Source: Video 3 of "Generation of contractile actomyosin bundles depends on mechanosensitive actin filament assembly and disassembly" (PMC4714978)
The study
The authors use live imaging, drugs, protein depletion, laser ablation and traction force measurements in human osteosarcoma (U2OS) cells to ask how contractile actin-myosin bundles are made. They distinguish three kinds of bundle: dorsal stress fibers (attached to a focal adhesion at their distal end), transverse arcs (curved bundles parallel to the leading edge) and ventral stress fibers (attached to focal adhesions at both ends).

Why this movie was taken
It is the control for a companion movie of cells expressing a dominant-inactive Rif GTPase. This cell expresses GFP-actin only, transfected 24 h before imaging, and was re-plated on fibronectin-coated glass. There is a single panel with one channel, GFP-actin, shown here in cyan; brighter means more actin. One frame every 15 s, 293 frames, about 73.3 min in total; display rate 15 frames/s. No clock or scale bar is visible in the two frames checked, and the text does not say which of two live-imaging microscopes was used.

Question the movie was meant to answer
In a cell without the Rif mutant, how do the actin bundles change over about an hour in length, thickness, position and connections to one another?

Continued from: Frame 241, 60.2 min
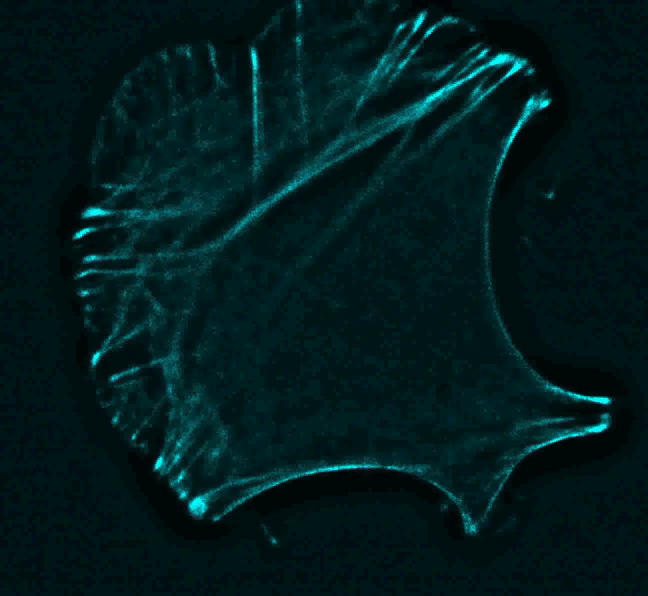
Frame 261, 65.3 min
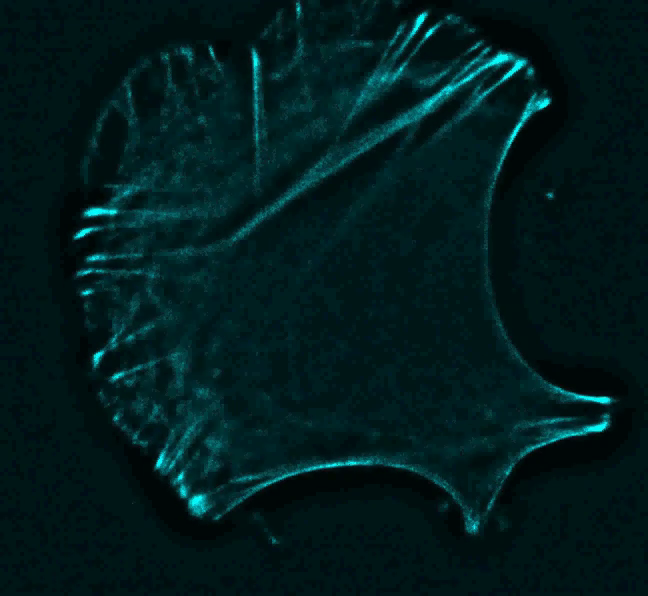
The arc is straightening into a more cable-like bundle, but its flank anchorage is narrowing back to one weak path. Its long stretch toward the front corner loses most of its remaining bow while the bend at its flank end shifts inward, drawing out the dim link to the flank dorsal fiber. The second strand along the flank fades by about 63 min, and the band it had joined spreads into patches. The young flank arc I described at 60.2 min has therefore failed to consolidate, probably because its actin disassembled or lost crosslinks before bundling stabilized it; a focus shift is possible.

Near the front corner, a dorsal bundle extends inward and meets the arc at a clearer Y by 65.3 min, probably transferring load there. The main dorsal fiber also lengthens inward from its fixed tip, consistent with growth at its adhesion. The faint inner bundle behind the arc spreads and dims as it drifts on toward the cell center, probably disassembling as it goes.

The front edge nearest the flank protrudes slightly, opening an actin-poor gap behind it, while the trailing edge keeps drawing inward. Radial strands sharpen beside this gap, possibly new dorsal fibers.

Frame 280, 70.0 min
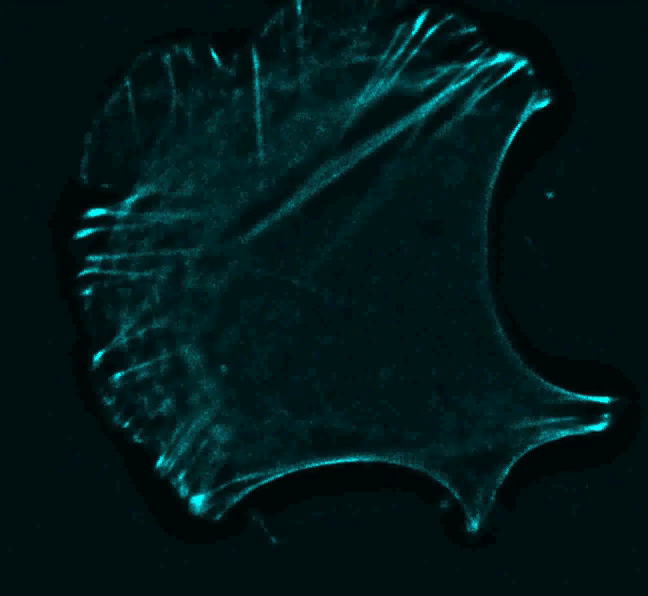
The arc is losing its visible anchor at the flank and straightening without snapping back. Its link to the flank dorsal fiber is still continuous at 67.8 min, then dims over about two minutes to a near gap, while the bend there flattens and the arc is left with a tapered end. Severing under tension should recoil quickly, so gradual disassembly or slipping of weakly crosslinked filaments is likelier, although the link could have risen out of focus. This weakens the early ventral-fiber reading and resembles how the old cable was first released from the flank.

The front dorsal links also prove temporary: the main dorsal fiber's inner end fades back toward its fixed tip, reversing its earlier lengthening, and the Y toward the front corner becomes less distinct as the arc edges inward.

The front edge nearest the flank has stopped advancing. Behind it, the actin-poor gap fills in and radial strands resolve into thin, separate fibers, supporting new dorsal fibers. Flank actin remains a patchy, uncondensed band, and the trailing edge between the flank corner and the protrusion retracts a little farther.

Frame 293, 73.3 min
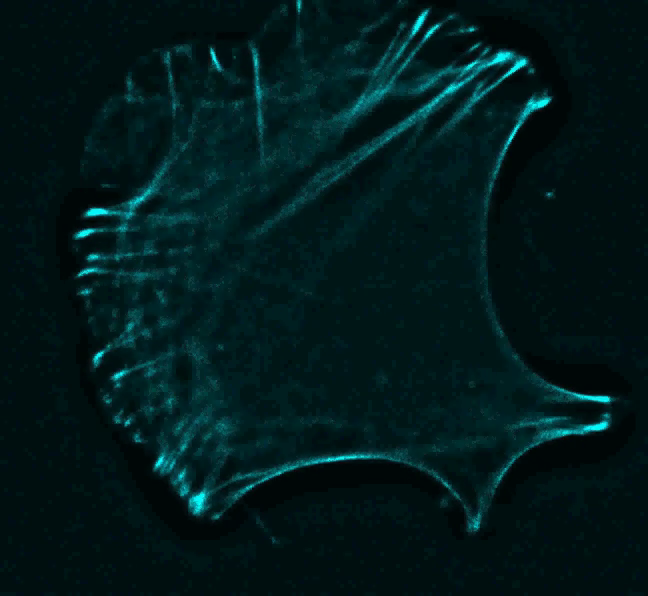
The cell is starting a new tension-bearing bundle in the recently extended front lamella while the old arc keeps losing its flank end. A short curved stub at the uppermost flank adhesions gains a faint extension from about 71 min. It becomes traceable to the inner end of a new front dorsal fiber by 72.3–72.8 min, then sharpens. Its inward bow across the thin lamella fits a young arc pulling between two anchors, probably compacted by unseen myosin from diffuse actin already there. Farther along the front, faint transverse streaks cross the dorsal fibers, perhaps further arc precursors.

The old arc's tapered end dims and retreats slightly without recoil, and its middle loosens into finer strands. The flank dorsal fiber it once joined also shortens toward its fixed tip, so both partners are probably disassembling. The concave edge facing away from the arc holds steady, while the trailing edge bundle between flank corner and protrusion still creeps inward.

Over the hour, then, this control cell repeatedly builds, links and compacts arcs, but neither of its two main cables keeps a visible flank anchorage as a stable ventral fiber would.

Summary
This U2OS cell works as a contractile actin network. Dorsal fibers with fixed outer tips hold transverse arcs that move inward and straighten, probably pulled by unlabelled myosin II. The dominant arc at 0 min splits where dorsal fibers hold it. By about 15 min its inner part has separated as a smooth cable, which straightens between the front corner and the flank by 25 min, loses its visible flank link by 28–29 min, dims in place, and mostly disappears at 47–48.5 min. Meanwhile, diffuse lamellar actin, which streams inward from the front, condenses into a second arc (22–36 min). It links to a flank dorsal fiber by 45–46 min and compacts until about 55 min, but that link dims between 67.8 and 70 min, without recoil. A short young arc then forms in the newly extended front lamella (71–73 min). Dorsal fibers lengthen, shorten and change partners throughout. The front edge nearest the flank advances at about 15–30 and 55–65 min, and the concave edges draw inward, mainly after 30 min. The network thus renews itself while the cell keeps its polarized shape.

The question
Arcs move inward, straighten and thicken by gathering actin, but they also split, leave fainter bundles behind, thin and disassemble; arcs in U2OS cells are known to move inward and disassemble before reaching the nucleus (PMC3718327). Dorsal fibers lengthen inward from fixed tips and can shorten again. Connections usually last minutes to tens of minutes. The 18.6 min frame shows the separated cable, 35.6 min its shortening beside the new arc, 55.7 min the new arc joined to a flank fiber, and 73.3 min that link lost and a young arc started. The movie answers the question partly: changes in layout are clear, but adhesions and myosin are unlabelled, focus shifts could mimic loss, there is no scale bar, and this is one cell. It cannot show what Rif does without the companion movie.

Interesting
1. Both main cables lose their flank ends while their front-corner ends persist longer. Flank adhesions or crosslinks may be weaker. The asymmetry is clear, the cause a guess. Paxillin and myosin labels with z-stacks, plus traction maps, would test it and exclude focus loss.

2. The first arc unzips between about 5 and 15 min, starting where a dorsal fiber holds it. Bundles may therefore be separable strands, with dorsal fibers setting where they part. I am fairly sure of the splitting, less of the mechanism. Cutting that dorsal fiber by laser should slow or stop the split. Weakening crosslinks should make splitting more frequent if they resist it, but losing alpha-actinin-1 removes dorsal fibers themselves (PMC3718327), so an acute or arc-specific perturbation would be needed.

3. The concave edge bundles outlast both arcs, but not unchanged: the middle of the one facing away from the arc loses about half its brightness, mostly after 45 min, as the edge bows inward. Edge bundles may be kept by steady tension while their actin content falls. At the trailing edge, a lobe collapses at about 30–36 min and leaves a short actin rod that stays outside the cell, dimming, to the end, probably a retraction remnant. Persistence and dimming are clear, the explanations tentative. FRAP of edge and arc bundles, plus membrane and adhesion markers and z-stacks, would distinguish turnover from thinning or focus loss.

